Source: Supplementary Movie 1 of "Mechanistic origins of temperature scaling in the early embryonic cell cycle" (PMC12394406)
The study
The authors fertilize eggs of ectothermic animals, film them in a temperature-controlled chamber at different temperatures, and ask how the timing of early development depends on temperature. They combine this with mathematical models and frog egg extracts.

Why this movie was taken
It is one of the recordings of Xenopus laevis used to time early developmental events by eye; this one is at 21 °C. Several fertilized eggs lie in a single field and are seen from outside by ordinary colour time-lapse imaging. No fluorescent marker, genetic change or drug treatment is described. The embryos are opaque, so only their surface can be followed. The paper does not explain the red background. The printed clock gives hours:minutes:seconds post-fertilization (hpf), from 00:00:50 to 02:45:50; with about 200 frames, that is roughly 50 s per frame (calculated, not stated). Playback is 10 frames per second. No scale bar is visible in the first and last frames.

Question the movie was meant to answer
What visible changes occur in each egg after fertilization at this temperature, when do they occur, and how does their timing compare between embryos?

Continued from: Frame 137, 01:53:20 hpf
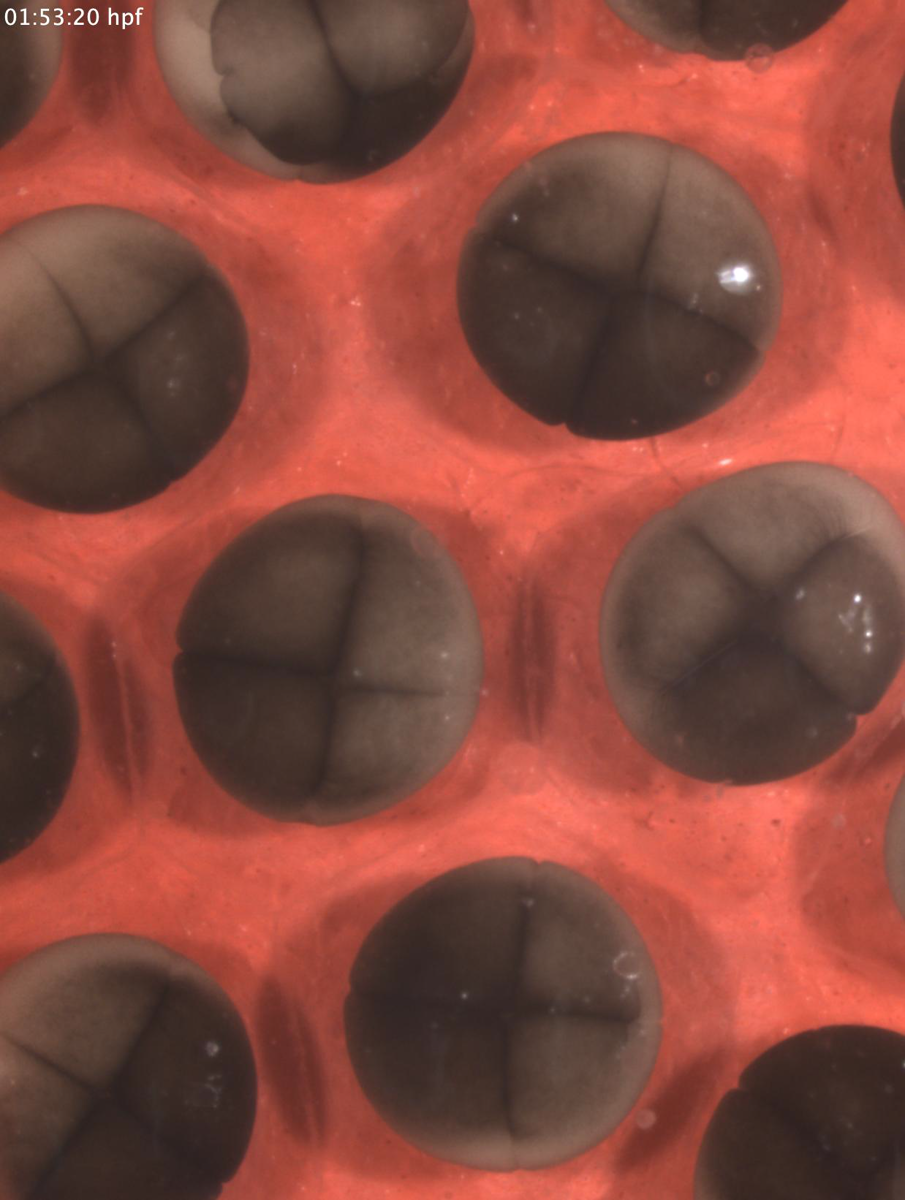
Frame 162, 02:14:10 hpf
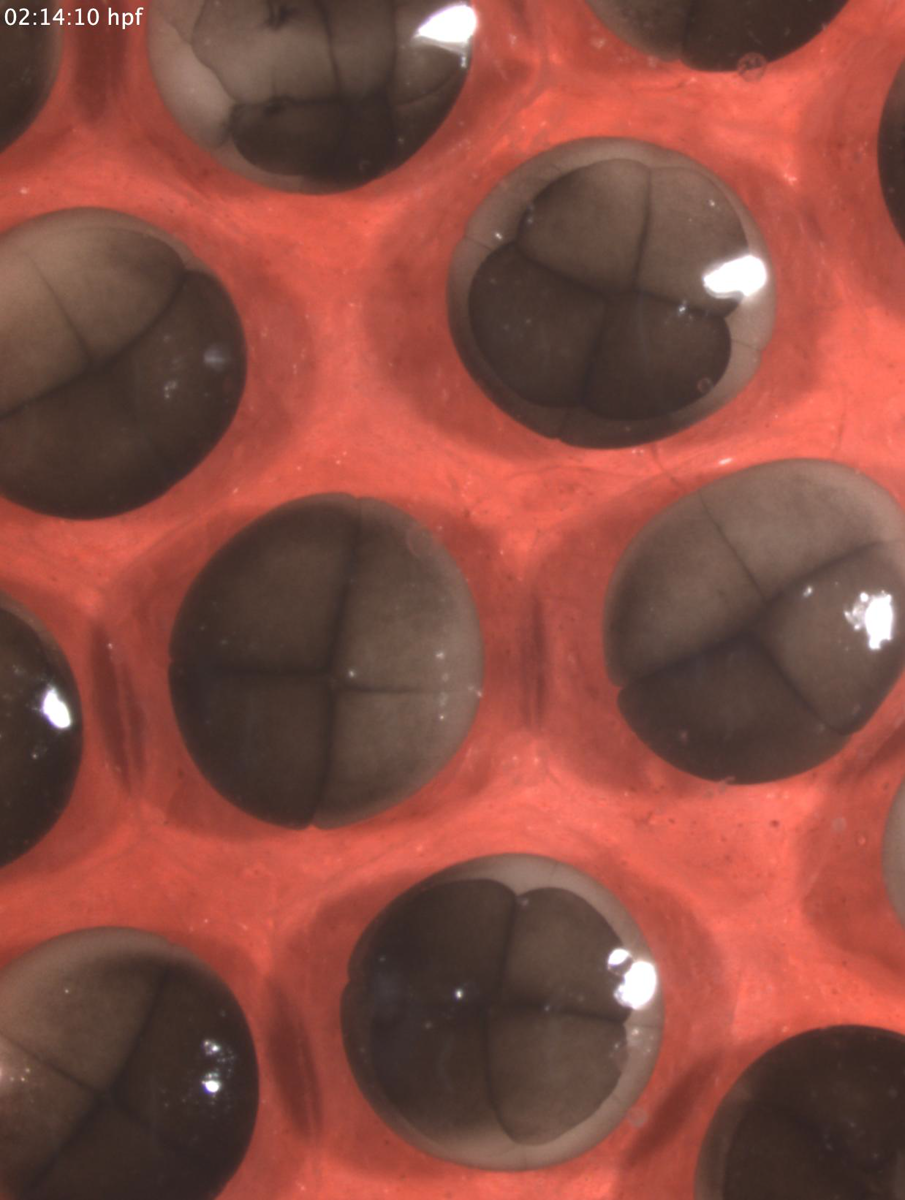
The embryos' third cleavage has begun, and it changes plane: a roughly horizontal furrow separates an upper animal quartet from vegetal cells below. In the bottom-middle and second-row right embryos this furrow first shows as a step at the margin at about 2 h 11–12 min and rings the cap by 2 h 14 min. The first two furrows continue across the outer rim, as expected for four cells beneath. In other work, third-division spindles stand nearly vertical and the furrow forms slightly above the equator (PMC4684228), making smaller animal cells.

The second-row right embryo furrows about 26 min after its previous division, so the short cycle persists. The second-row left embryo shows only an early marginal step from about 2 h 13 min, while the central embryo and its right-hand neighbour remain four-celled; the neighbour's cortical folds relax, suggesting declining furrow tension.

The top embryo subdivides again from about 2 h 7 min, roughly 26 min after its previous round, so its cells keep the same period and lead the next embryos by only about 4 min. What sets it apart is pattern rather than speed: its cells are divided by furrows of mixed orientation, and more of them are visible than the half-cropped surface of a regular embryo would be expected to show. Misplaced or extra spindles would explain that better than a faster oscillator.

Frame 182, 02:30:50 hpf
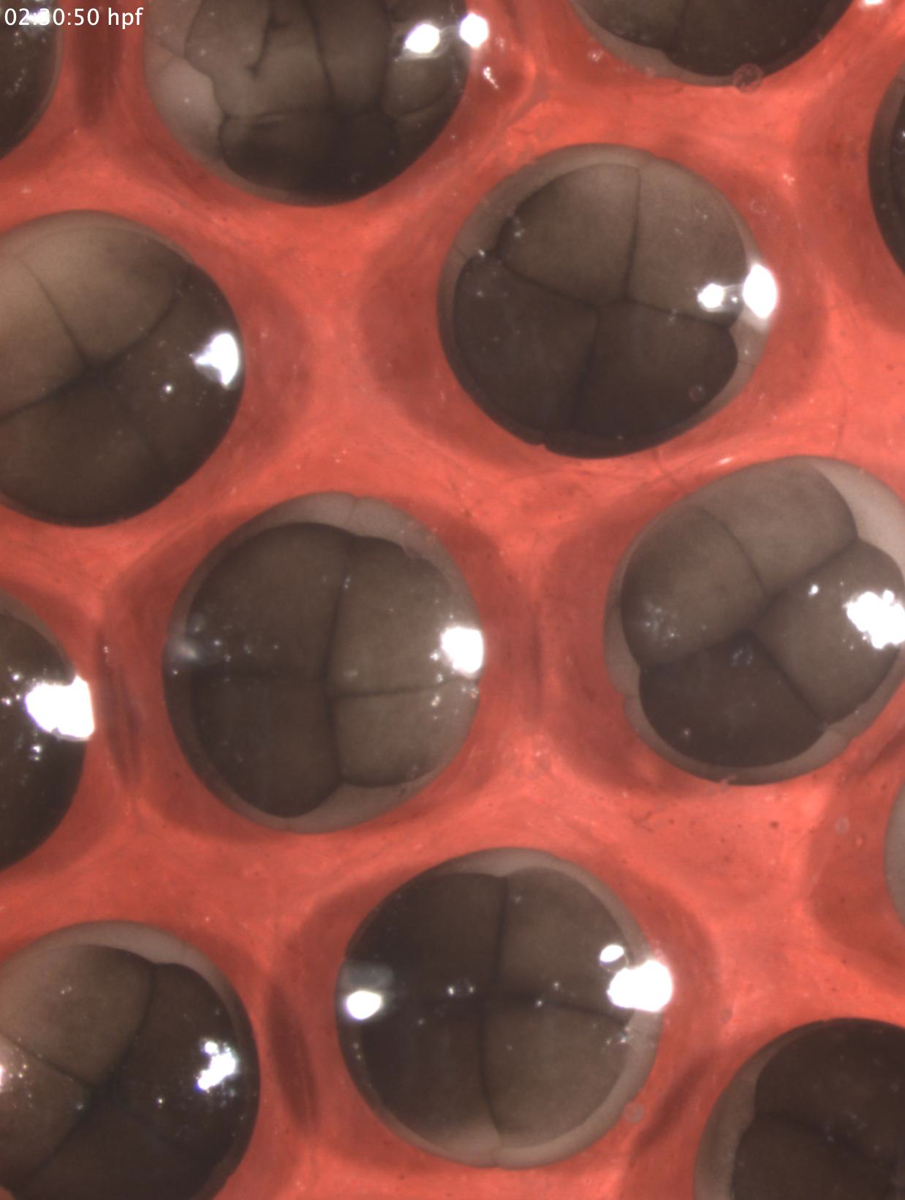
The third cleavage now reaches the later embryos, setting a smaller animal quartet above larger yolky cells. The lower-right embryo shows its step by about 2 h 16 min. In the central embryo a step appears at 2 h 17–18 min, and by 2 h 20 min a furrow rings its cap; a pale rim appearing nearly all round fits a horizontal division rather than tilting. Its right-hand neighbour begins at about 2 h 19–20 min and is clearly ringed by 2 h 22 min. Both divide roughly 27–30 min after their second cleavage, close to the earlier embryos' interval. The neighbour's lag has not grown, which suggests delay inherited from the first cycle, not a persistently slow oscillator.

In the second-row right embryo, the rim narrows and the step softens as the animal cells spread, probably because cortical tension falls and cell contacts extend after cytokinesis. No clear fourth furrow appears there, so it is probably between divisions. The second-row left embryo keeps a thin pale rim along its lower margin from about 2 h 16 min, below a darker edge, so its horizontal furrow probably lies just at the visible border. In the top embryo the furrows of the last round extend and darken into creases that end blindly within cells, but no fresh round begins.

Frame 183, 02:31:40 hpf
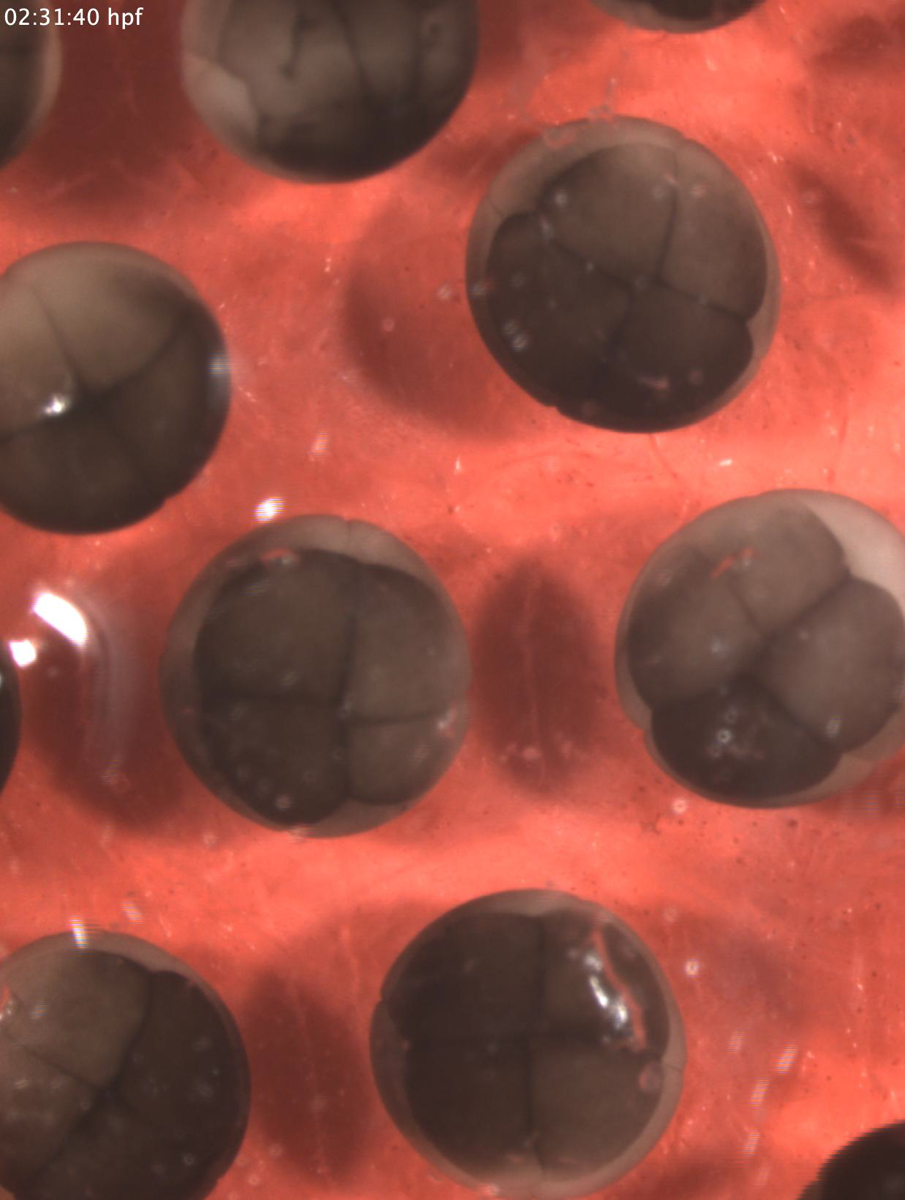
The embryos keep the same cleavage pattern: no new furrow forms in these 50 s, and the central embryo and its right-hand neighbour keep the animal quartet and vegetal rim of their third division. What changes is their surroundings. The embryos shift by different amounts and directions, specks appear over and between them, and the large reflections on their tops, which had been growing for some forty minutes, almost vanish. The fully visible outlines also shrink by roughly 7–11% in area. Liquid was therefore probably added, covering tops that had come close to the surface and letting slightly flattened embryos round up, though the background does not say so.

Each embryo moves as a unit, its furrows travelling with its outline, which shows that blastomere contacts and the surrounding envelope hold under this disturbance. The second-row right and bottom-middle embryos show slightly different stretches of pale rim, best explained by this passive rounding, small tilts and altered lighting rather than renewed cortical contraction. The fourth cycle probably continues inside, but any brief effect on its timing cannot be judged yet.

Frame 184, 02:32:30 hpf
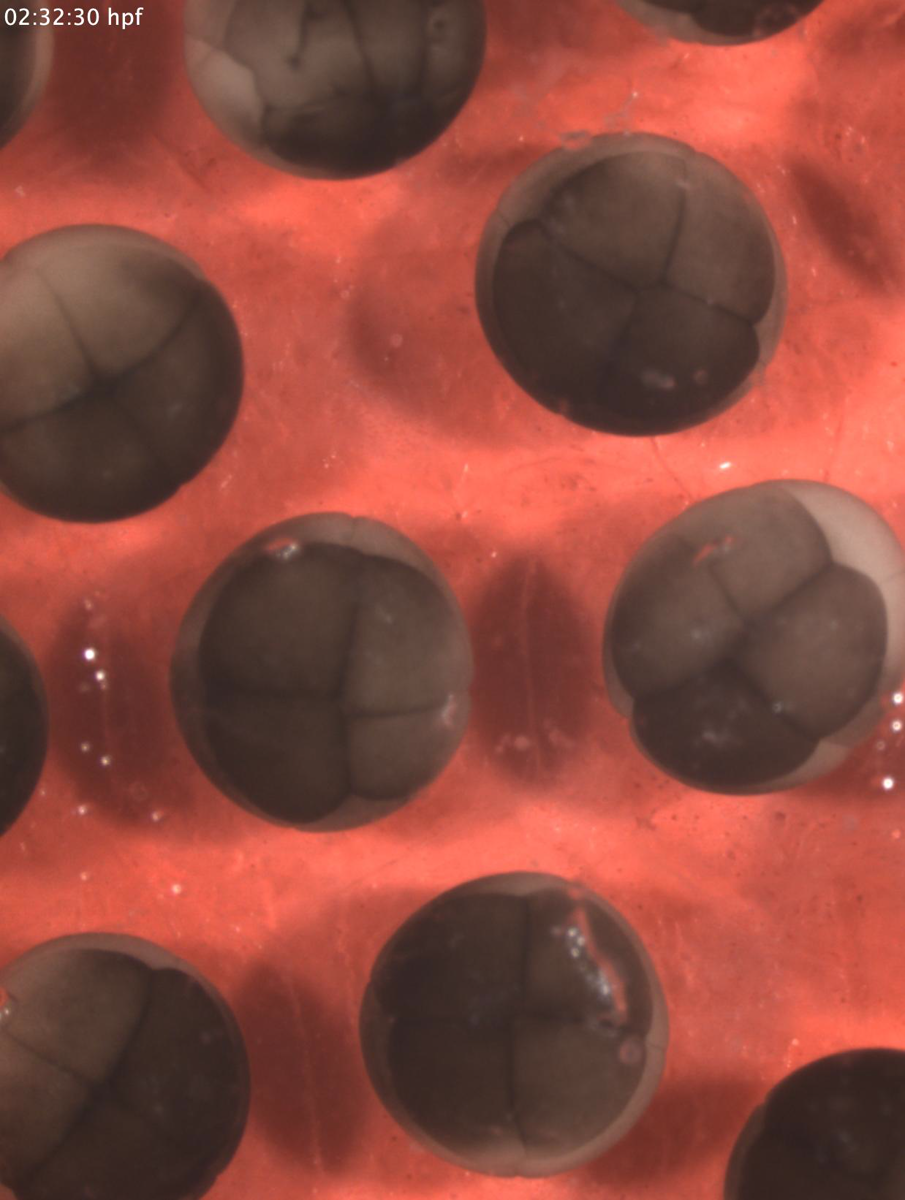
The embryos remain between divisions, and the disturbance has moved them without visibly damaging them or altering their cleavage pattern. They are still being carried different distances and directions: the lower-right neighbour moves well into view, the bottom-middle embryo shifts up beside it, and the embryo at the left edge moves inward. Many of the specks have gone or moved, so liquid or loosened jelly is probably still settling, and the outlines shrink by a further 4–5% in area as the embryos finish rounding up.

Each embryo's furrows travel with its outline. The central embryo and its right-hand neighbour keep four animal cells above a pale vegetal rim, and no blastomere separates or bulges, so cell contacts appear to hold. Small rim differences fit passive rounding and tilting better than contraction.

The absence of a fourth furrow does not imply that the disturbance slowed the cell-cycle oscillator. The second-row right embryo began its third cleavage only about 20 min ago, near 2 h 12 min, and its last interval was about 26 min, so it would not be due until about 2 h 38 min.

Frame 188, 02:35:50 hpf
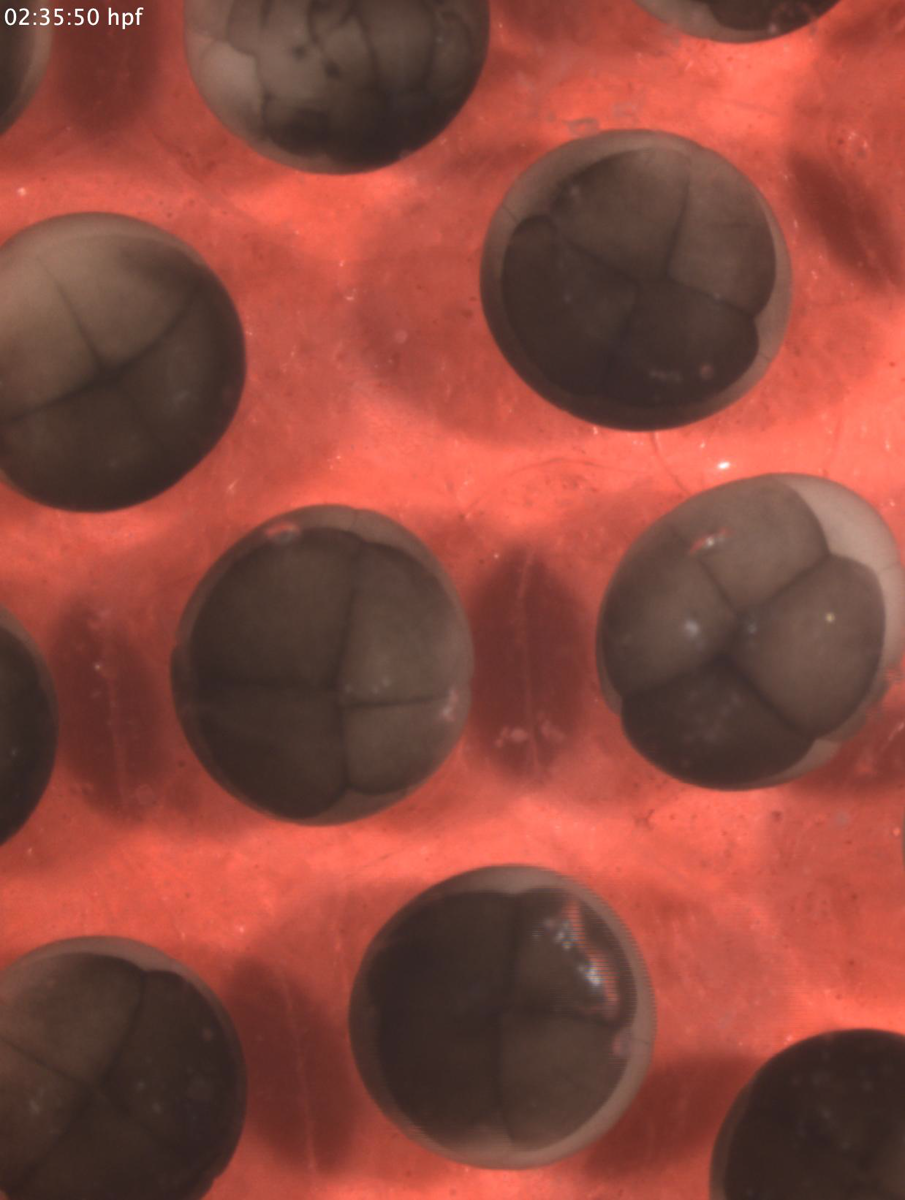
The embryos' fourth round of division is beginning, with the top embryo leading. From about 2 h 34 min its animal cells gain additional grooves and dark pits, especially where cell borders meet, and the pattern becomes progressively clearer through 2 h 35 min. This comes about 27 min after it began subdividing near 2 h 7 min, so its oscillator keeps close to the short-cycle pace and shows no obvious delay from the disturbance. Pits like these fit contractile furrows pulling the surface inward, although cropping prevents a cell count.

The second-row right embryo follows closely: by 2 h 35 min 50 s a faint groove crosses one of its paler animal cells, about 24 min after its third furrow, so the disturbance has not held it back either. The central embryo keeps its animal quartet with no clear fourth furrow. Its pale rim narrows a little on one side as the pigmented cells reach outward, which fits post-cleavage spreading, but a slight tilt could do the same.

The bottom-middle embryo and its lower-right neighbour still shift as intact units; the bottom-middle one is moving even as the last frame is captured, so the bath has not fully settled.

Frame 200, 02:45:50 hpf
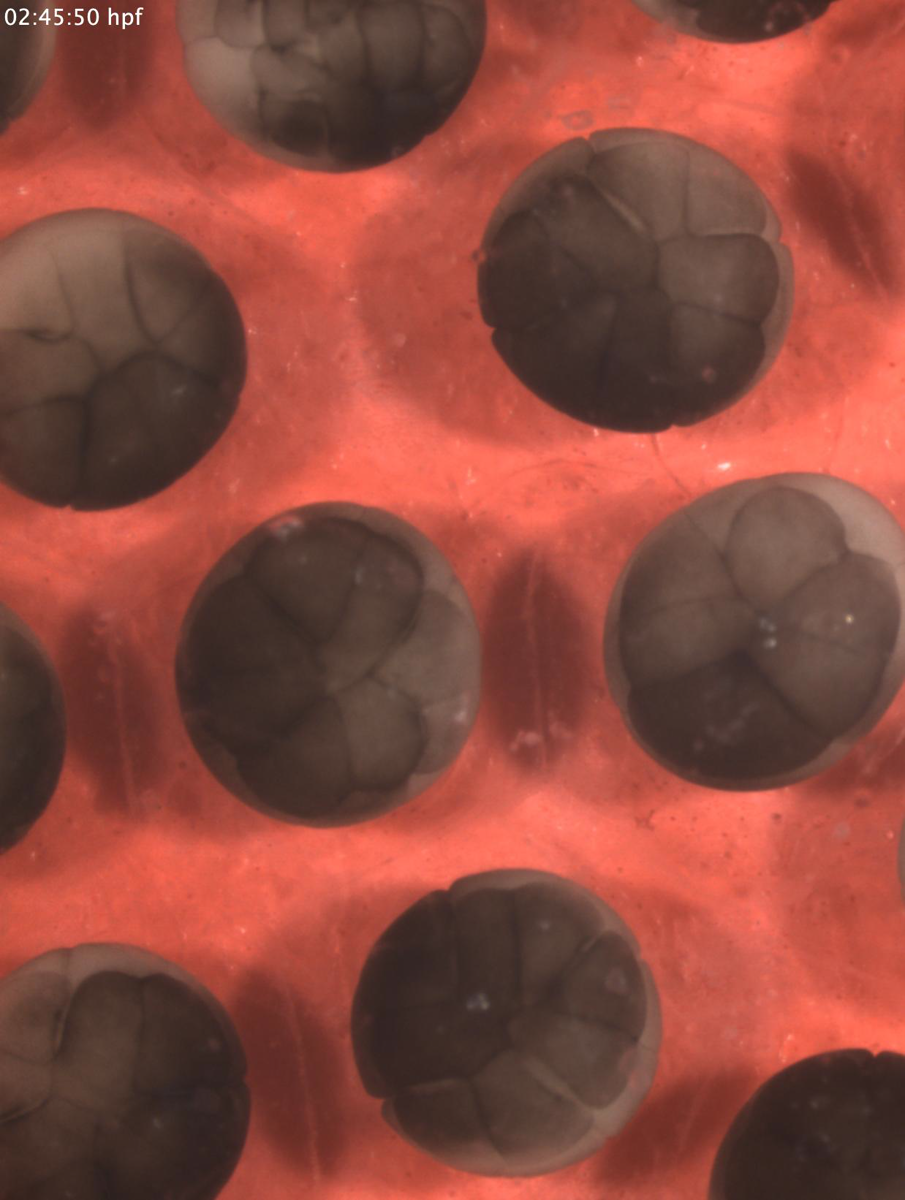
The embryos enter fourth cleavage: the animal quartet splits toward eight cells, mostly by upright furrows that restore a meridional plane after the horizontal third division. In the second-row right embryo grooves now cross all four animal cells by 2 h 37 min, when they also appear in the bottom-middle embryo; they reach the second-row left by about 2 h 39–41 min, the central embryo by about 2 h 42–44 min, and only faintly its right-hand neighbour by 2 h 45 min. Leaving out the top embryo, this spread of about 9 min is close to that at first cleavage, again suggesting inherited offsets around similar clocks.

The second-row right and central embryos divide roughly 24 min after their third furrows, slightly sooner than after their second, so the disturbance caused no obvious delay. The second-row left embryo divides two short cycles after its second cleavage, which supports reading its thin marginal rim as a mostly hidden third furrow.

In the top embryo, the pits give way to clearer cell borders, as expected when furrows mature into cell contacts.

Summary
A Xenopus egg answers fertilization with a cortical response, then runs one long cell cycle followed by short cleavages that partition its cytoplasm. The pigmented cortex contracted toward the animal pole by about 6 min. Gravity turned most eggs animal-side up by about 8–13 min, showing that they were free to rotate. By 19 min the cortex had largely relaxed. A quiet interphase followed, but from about 40 min in the top egg, and about 55 min in others, pigment shifted so that part of the cap became paler; cortical rotation remained possible but unproven. Most embryos made a first furrow at about 1 h 16–24 min, a perpendicular second at about 1 h 41–51 min, a horizontal third at about 2 h 11–20 min, and a fourth from about 2 h 36 min; the top embryo was always first. The short cycles took about 24–30 min. In other work, Cdk1–cyclin B drives these divisions, and the shortening after the first reflects a lower Wee1-to-Cdc25 balance (PMC3921120). The movie shows only their surface outcome. A bath disturbance near 2 h 31 min, probably added liquid, let the embryos round up slightly and caused no obvious delay.

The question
The movie answers clearly for cleavage order and approximate timing, but only partly for the whole sequence. Frames from about 5–19 min show contraction, righting and relaxation; those near 1 h 16–24, 1 h 41–51, 2 h 7–20 and after 2 h 34 min show four cleavages. Neighbouring embryos contracted almost together, then cleaved within roughly 8–13 min of one another. The central embryo's right-hand neighbour was last among the embryos that could be timed, without falling steadily further behind. Cropping and tilt hide furrows in several embryos, and onset is judged by eye. Fertilization itself, calcium, pronuclei and mitosis are not seen. One temperature cannot show temperature scaling.

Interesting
The top embryo kept the common pace, with rounds at about 1 h 16, 1 h 41, 2 h 7 and 2 h 34 min, only 1–4 min ahead of the next, yet its furrows were ragged and of mixed orientation from the second round, and it seemed to hold extra cells. A faster clock does not fit. Its pigment had also segregated more strongly than its neighbours' before any furrow. Extra sperm centrosomes (polyspermy) or misplaced spindles might explain both. Confidence is low because of cropping, and its first cleavage showed a single furrow in view; staining DNA and centrosomes in such embryos would test it.

The spread in cleavage times, leaving out the top embryo, stayed near 7–9 min over four divisions. Most variation may therefore arise before or during the first cycle, as would be expected if each period varies by about 5% (PMC3921120), since 5% of the long first cycle is several minutes. Confidence is moderate, with few embryos; scoring many embryos and correlating successive intervals, alongside a Cdk1 sensor in single embryos, would test it.

Several embryos had distinctly paler cells on one side, facing different ways, and the paler side had already appeared before first cleavage, at about 55–75 min. In X. tropicalis a lighter animal area marks the future dorsal side (PMC4684228), so this might record cortical rotation. Confidence is low, because tilt can mimic it, and in the bottom-middle embryo the first furrow ran along the pale border rather than through the pale area; marking pale cells and following them to the dorsal lip would test it.

